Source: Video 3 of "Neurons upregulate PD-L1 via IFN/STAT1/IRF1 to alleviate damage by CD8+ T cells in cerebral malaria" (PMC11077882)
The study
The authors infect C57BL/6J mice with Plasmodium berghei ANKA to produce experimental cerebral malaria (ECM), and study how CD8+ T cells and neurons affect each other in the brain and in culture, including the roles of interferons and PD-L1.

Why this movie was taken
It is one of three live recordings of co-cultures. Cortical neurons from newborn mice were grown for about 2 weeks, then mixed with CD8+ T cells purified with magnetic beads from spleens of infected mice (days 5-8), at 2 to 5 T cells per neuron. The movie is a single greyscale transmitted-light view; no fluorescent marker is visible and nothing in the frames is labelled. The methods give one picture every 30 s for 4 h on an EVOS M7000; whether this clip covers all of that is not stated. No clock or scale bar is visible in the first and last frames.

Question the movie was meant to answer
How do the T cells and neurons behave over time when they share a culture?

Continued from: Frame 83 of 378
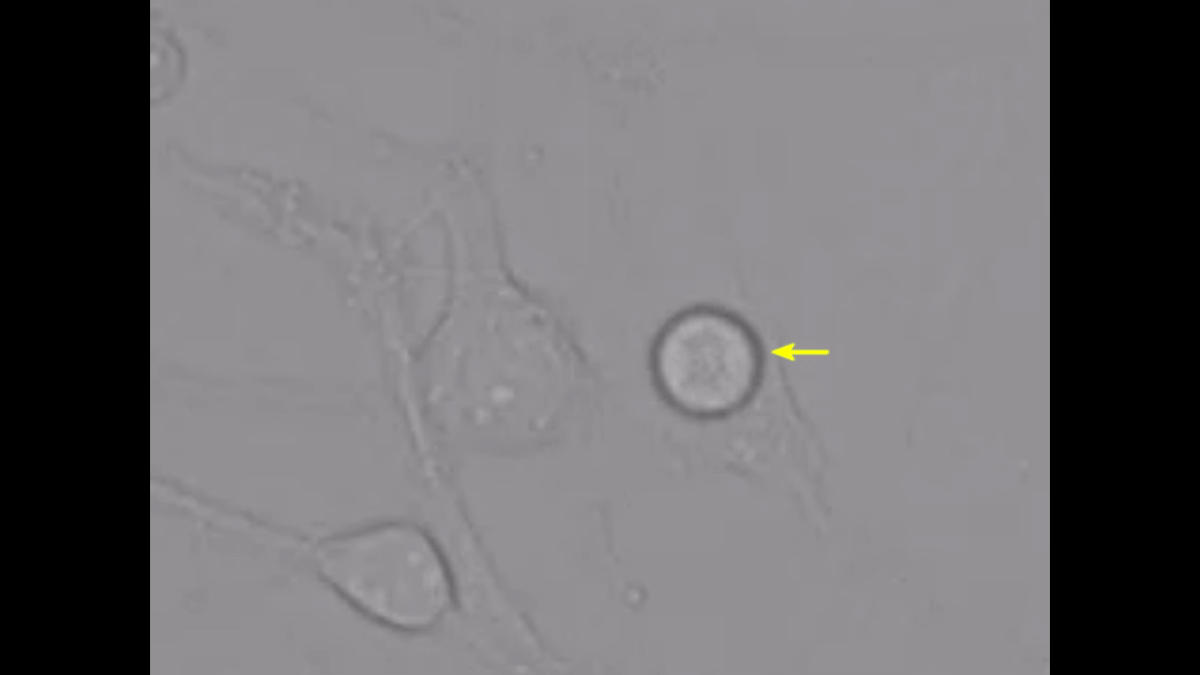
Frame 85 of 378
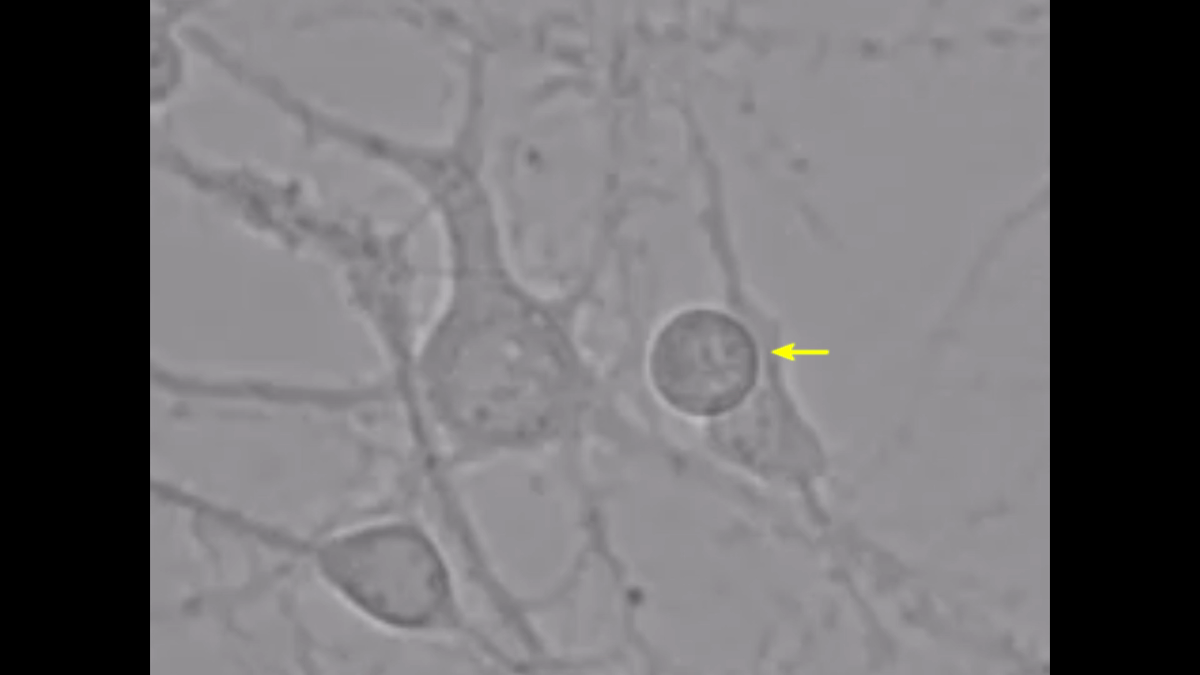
The neurons kept their processes throughout: the large neuron's branches, the spindle-shaped neuron's processes at both ends and the fine neurite mesh all return where they were within two frames as focus recovers. Retraction and regrowth could not restore them so exactly. The neurites are continuous, with a few small thickenings but no row of swellings suggesting degeneration, and the large soma's nuclear region remains distinct.

The probable CD8+ T cell becomes dense and bright-haloed again, so it has kept much of its contents. Its diameter returns to the value seen whenever it looked dense before, so it has neither swollen nor shrunk. Bright streaks inside, mostly on the side nearest the neuron's upper process, could be vacuoles, organelles or nuclear folds; without labels, they cannot show granules polarising toward a target.

The cell still overlaps the upper soma of the spindle-shaped neuron, round and unflattened. The association persists without visible neuronal damage, but whether antigen recognition or simple adhesion holds it remains open.

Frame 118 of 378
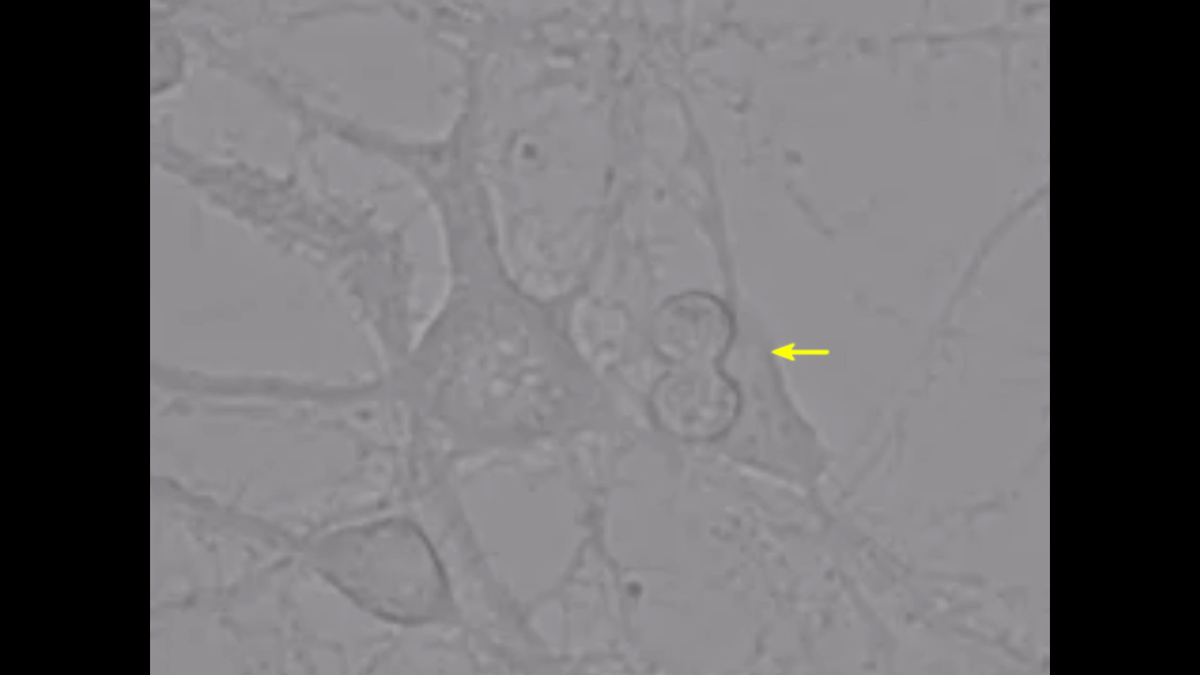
The rounded cell is dividing. It stays spherical at first, then lengthens roughly parallel to the spindle-shaped neuron, and a cleavage furrow appears, first clear on the side facing that neuron, before cutting in from both sides to leave two joined lobes. An actomyosin ring probably drives this, after spindle elongation has separated the chromosomes. Each lobe is about four-fifths of the parent's diameter, as expected when one sphere splits into two without changing volume. Division is not complete, since a neck still joins them.

I was wrong to read the roundness and immobility mainly as arrest or poor health: animal cells round up and stiffen as they enter mitosis (PMC7423972), which can explain much of both. At 30 s per frame, elongation and furrowing would take about 11 minutes, typical for mammalian cells.

Division excludes a mature neuron and fits an activated CD8+ T cell, although a glial cell remains possible. The neuron need not have triggered it, because splenic priming may have committed the cell earlier. The neurons remain intact.

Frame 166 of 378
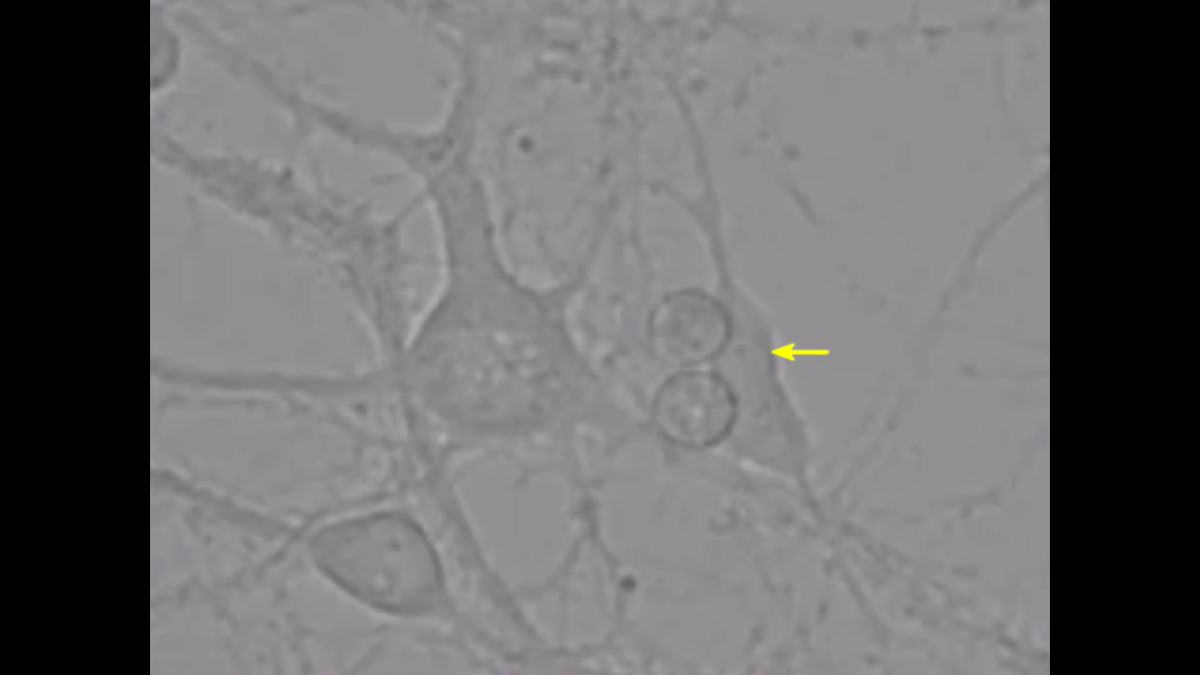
The furrow finishes cutting early, and the cell becomes two daughters of nearly equal size. They first sit flattened against each other across the division plane, then round up and move apart until their centres are a little more than one diameter from each other. In the later part they draw back together by about a sixth of a diameter, leaving almost no gap. As the actomyosin ring closes, it pinches the neck to a narrow bridge; cortical tension then probably draws each daughter into a sphere. A surviving midbody bridge, or simple adhesion, could bring them back together, but neither is resolved, so complete abscission cannot be confirmed.

Both daughters stay over the spindle-shaped neuron, without spreading or crawling. At 30 s per frame, about 20 minutes have passed since the furrow closed. A glial daughter would often begin flattening onto the substrate by then, so roundness leans towards lymphocytes, but not decisively.

The spindle-shaped neuron's lower corner tapers slightly, perhaps through small remodelling or focus. No neuron blebs and the main processes persist, so the division beside them causes no visible injury.

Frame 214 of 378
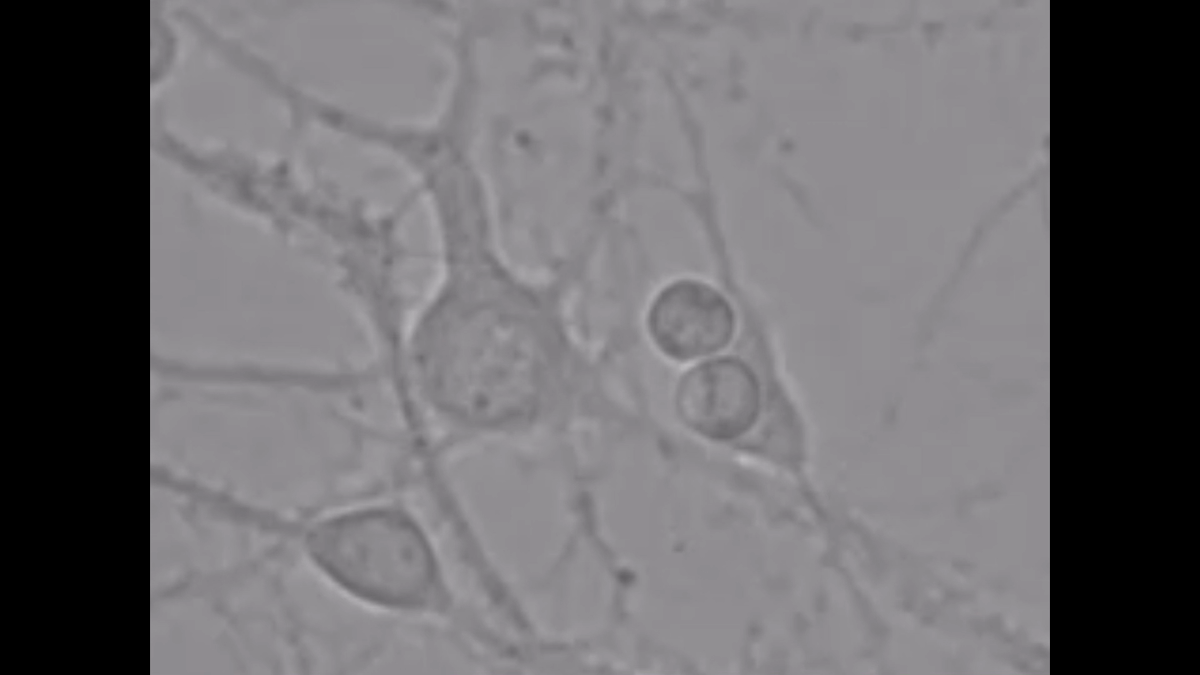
The two daughter cells stay together while one pivots about the other: the lower daughter shifts about a third of its diameter toward the spindle-shaped neuron's soma, while the upper one barely moves. The shift is gradual and then stops, and their spacing hardly changes. A surviving midbody bridge or adhesion could couple them, but neither is resolved, and passive settling against the neuron could also turn the pair. Neither daughter polarises, so this is not clear crawling or target-seeking.

Both regain density and bright edges, as the parent did with refocusing, so there is no sign of leakage. A dark streak appears in the lower daughter but stays fixed relative to the network while the cell slides across it. It is therefore probably the margin of the neuron's soma seen through the transparent cell, not a nuclear fold, which means that this daughter now straddles that margin. At 30 s per frame, they have stayed round for roughly 45 minutes after cleavage; this further favours lymphocytes over spreading glia, though activated T cells often crawl again after dividing.

The large neuron's nuclear outline sharpens, probably with focus, and the neurons' main processes remain continuous without blebs. Prolonged overlap with both daughters still causes no visible injury.

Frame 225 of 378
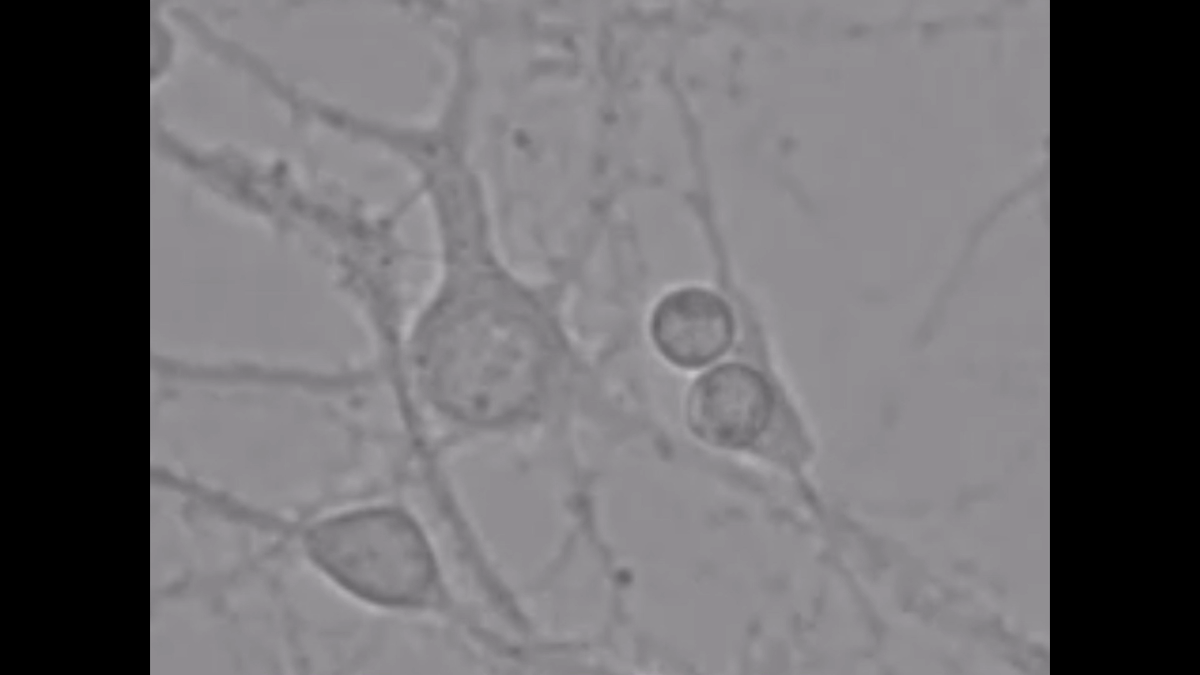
The two daughter cells keep pivoting and also start to shift as a pair along the spindle-shaped neuron toward its lower process. The lower daughter moves about a sixth of its diameter and the upper one about a tenth, with their spacing nearly unchanged. The movement I described as having stopped has therefore resumed. The margins of the neuron's soma and the large neuron all hold their places, so neither stage drift nor a remodelling soma carries the cells. Weak adhesion with small cortical movements, or passive settling, could do so.

The lower daughter's dark streak becomes less distinct and a pale crescent shows along its side away from the neuron. That crescent is probably the part of the cell lying beyond the soma's margin, over cell-free substrate, so it need not mean that the nucleus is moving or the cell rolling. Neither daughter forms a leading edge or uropod, so T-cell migration has not clearly resumed. The neurons show no blebs or broken processes, so there is no evidence of injury.

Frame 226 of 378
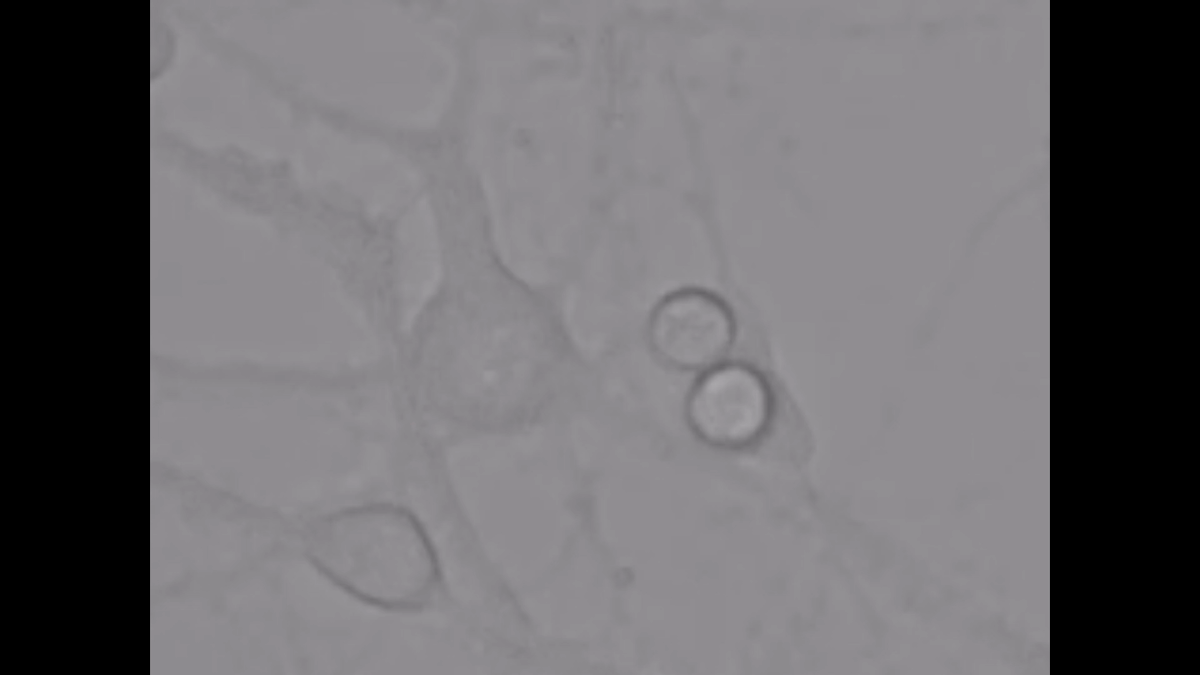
The co-culture probably did not change in this step: the focal plane jumped again, as it did before the division. Neurites and the large neuron's nuclear detail fade together while the somata keep their places, so this is neither retraction nor nuclear breakdown.

Both daughter cells turn from dense to bright-centred with a dark rim, as their parent did. This suggests that each still holds enough cytosol to bend light like a lens, although it does not prove viability. The lower daughter brightens more, so it probably sits at a slightly different height from its sister, or differs in density.

The pair stays round and adjacent, with no measurable further slide along the spindle-shaped neuron. That neuron's soma and the pear-shaped neuron keep smooth outlines without blebs, but fine neurites cannot be judged here.

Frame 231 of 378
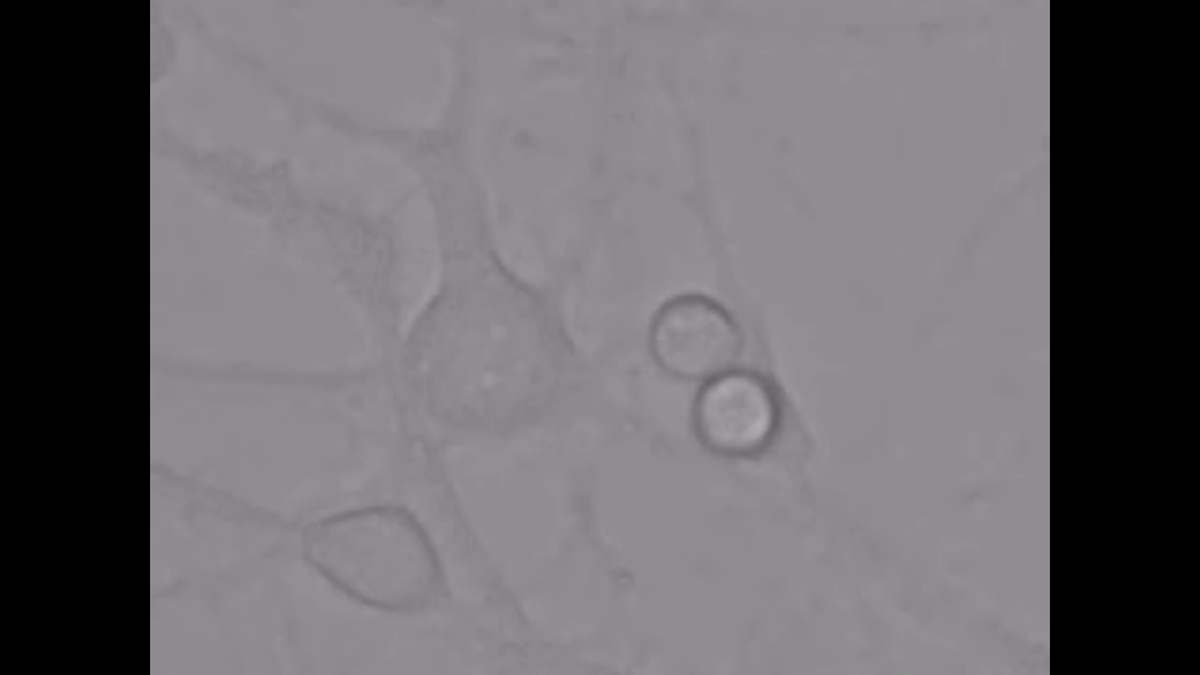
The two daughter cells continue their slow slide as a pair along the spindle-shaped neuron, each moving about a tenth of its diameter toward the lower process while their spacing stays nearly the same. The large and pear-shaped neurons hold their places, and the spindle-shaped neuron's faint lower margin shows no clear matching shift, so its soma still does not appear to carry them. At 30 s per frame this takes about 2.5 minutes, well below typical T-cell crawling speed. Weak cortical activity, a residual bridge or mutual adhesion with passive drift could each contribute.

The lower daughter's outline briefly becomes angular on its lower side, then round again. This could be a small protrusion, but changing focus prevents calling it renewed motility.

When focus briefly returns, both daughters look dense, the lower one more mottled, so neither has become an emptied ghost. The neurites are also still there and continuous, confirming that their fading was optical. Neuronal injury remains absent.

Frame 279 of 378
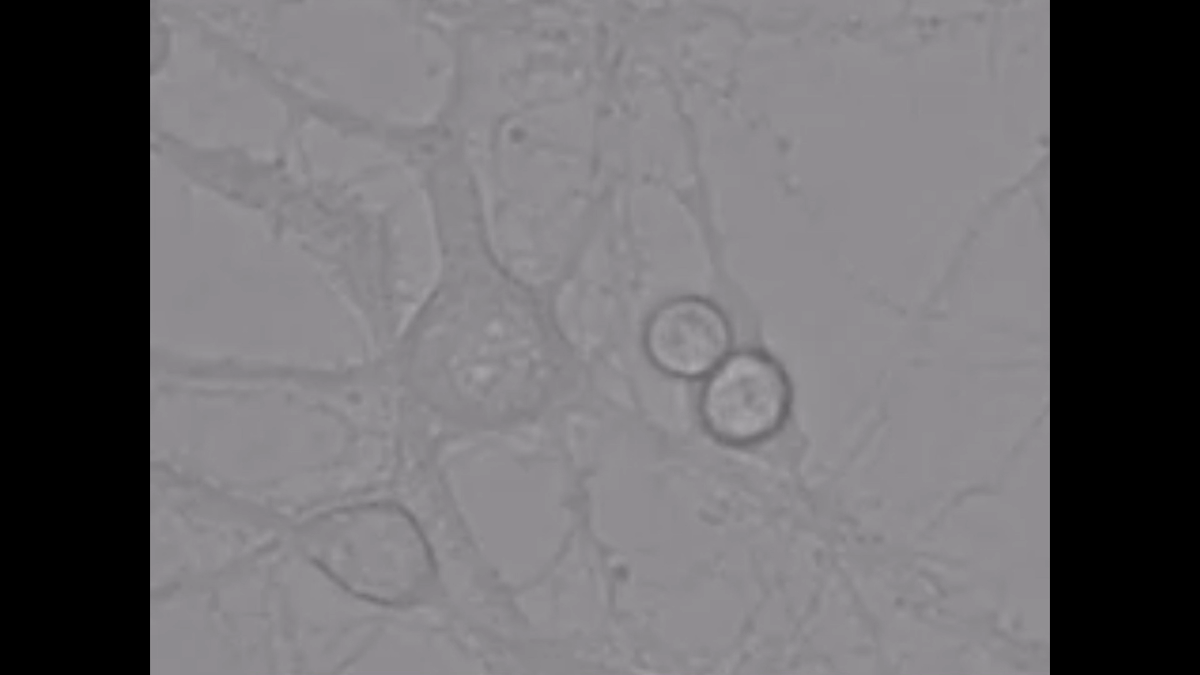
The two daughter cells briefly change shape, the clearest sign so far that their cortex is active. The upper one becomes oval across the line joining the pair, while the lower one forms a blunt corner beside its sister. The upper daughter rounds first, then the lower. The pear-shaped neuron keeps its outline, so focus alone does not explain this, and the angular outline I doubted last time was probably real. Local actin pushing or uneven actomyosin tension could deform them, perhaps as early attempts to polarise; pulling along a midbody bridge fits poorly with the upper cell's orientation.

As its corner disappears, the lower daughter swings outward over the spindle-shaped neuron, ending about a fifth of a diameter away, while its sister barely moves. The earlier joint slide toward the lower process has not continued. At 30 s per frame this takes about 24 minutes, so effective crawling has not resumed.

The neurites reappear intact as focus returns, and the somata do not bleb, so prolonged association still causes no visible injury.

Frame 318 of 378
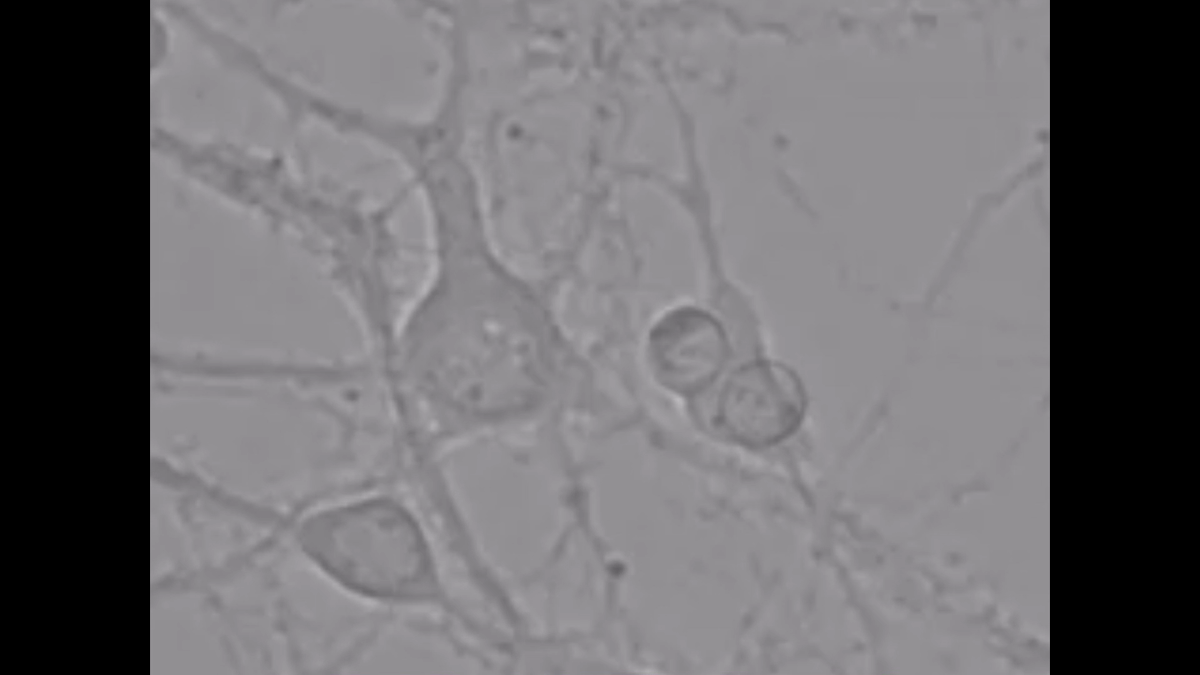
The two daughter cells keep turning slowly about each other over the spindle-shaped neuron, still without effective crawling. Against the network, the lower one edges outward by about a quarter of its diameter, while the upper one moves a similar distance toward the neuron's lower process, mostly later on. Both deform again midway, the upper becoming oval and the lower briefly angular, which supports an active cortex without stable polarity.

As focus improves, both regain density. A pale crescent appears on the lower daughter's outer side, and its inner edge lines up with the neuron's soma margin, so this daughter probably now overhangs that margin, though an organelle-poor protrusion or bleb remains possible. On its other side, the soma's opposite margin comes into the open with a smooth outline. The upper daughter shows a dense patch on the side away from its sister, perhaps nucleus or gathered organelles.

At 30 s per frame, the daughters have stayed rounded for roughly 100 minutes since cleavage. Spreading glia now fit poorly, but weak adhesion, low activity and antigen arrest remain unresolved. The neurons' somata and processes remain smooth and continuous, with no visible injury.

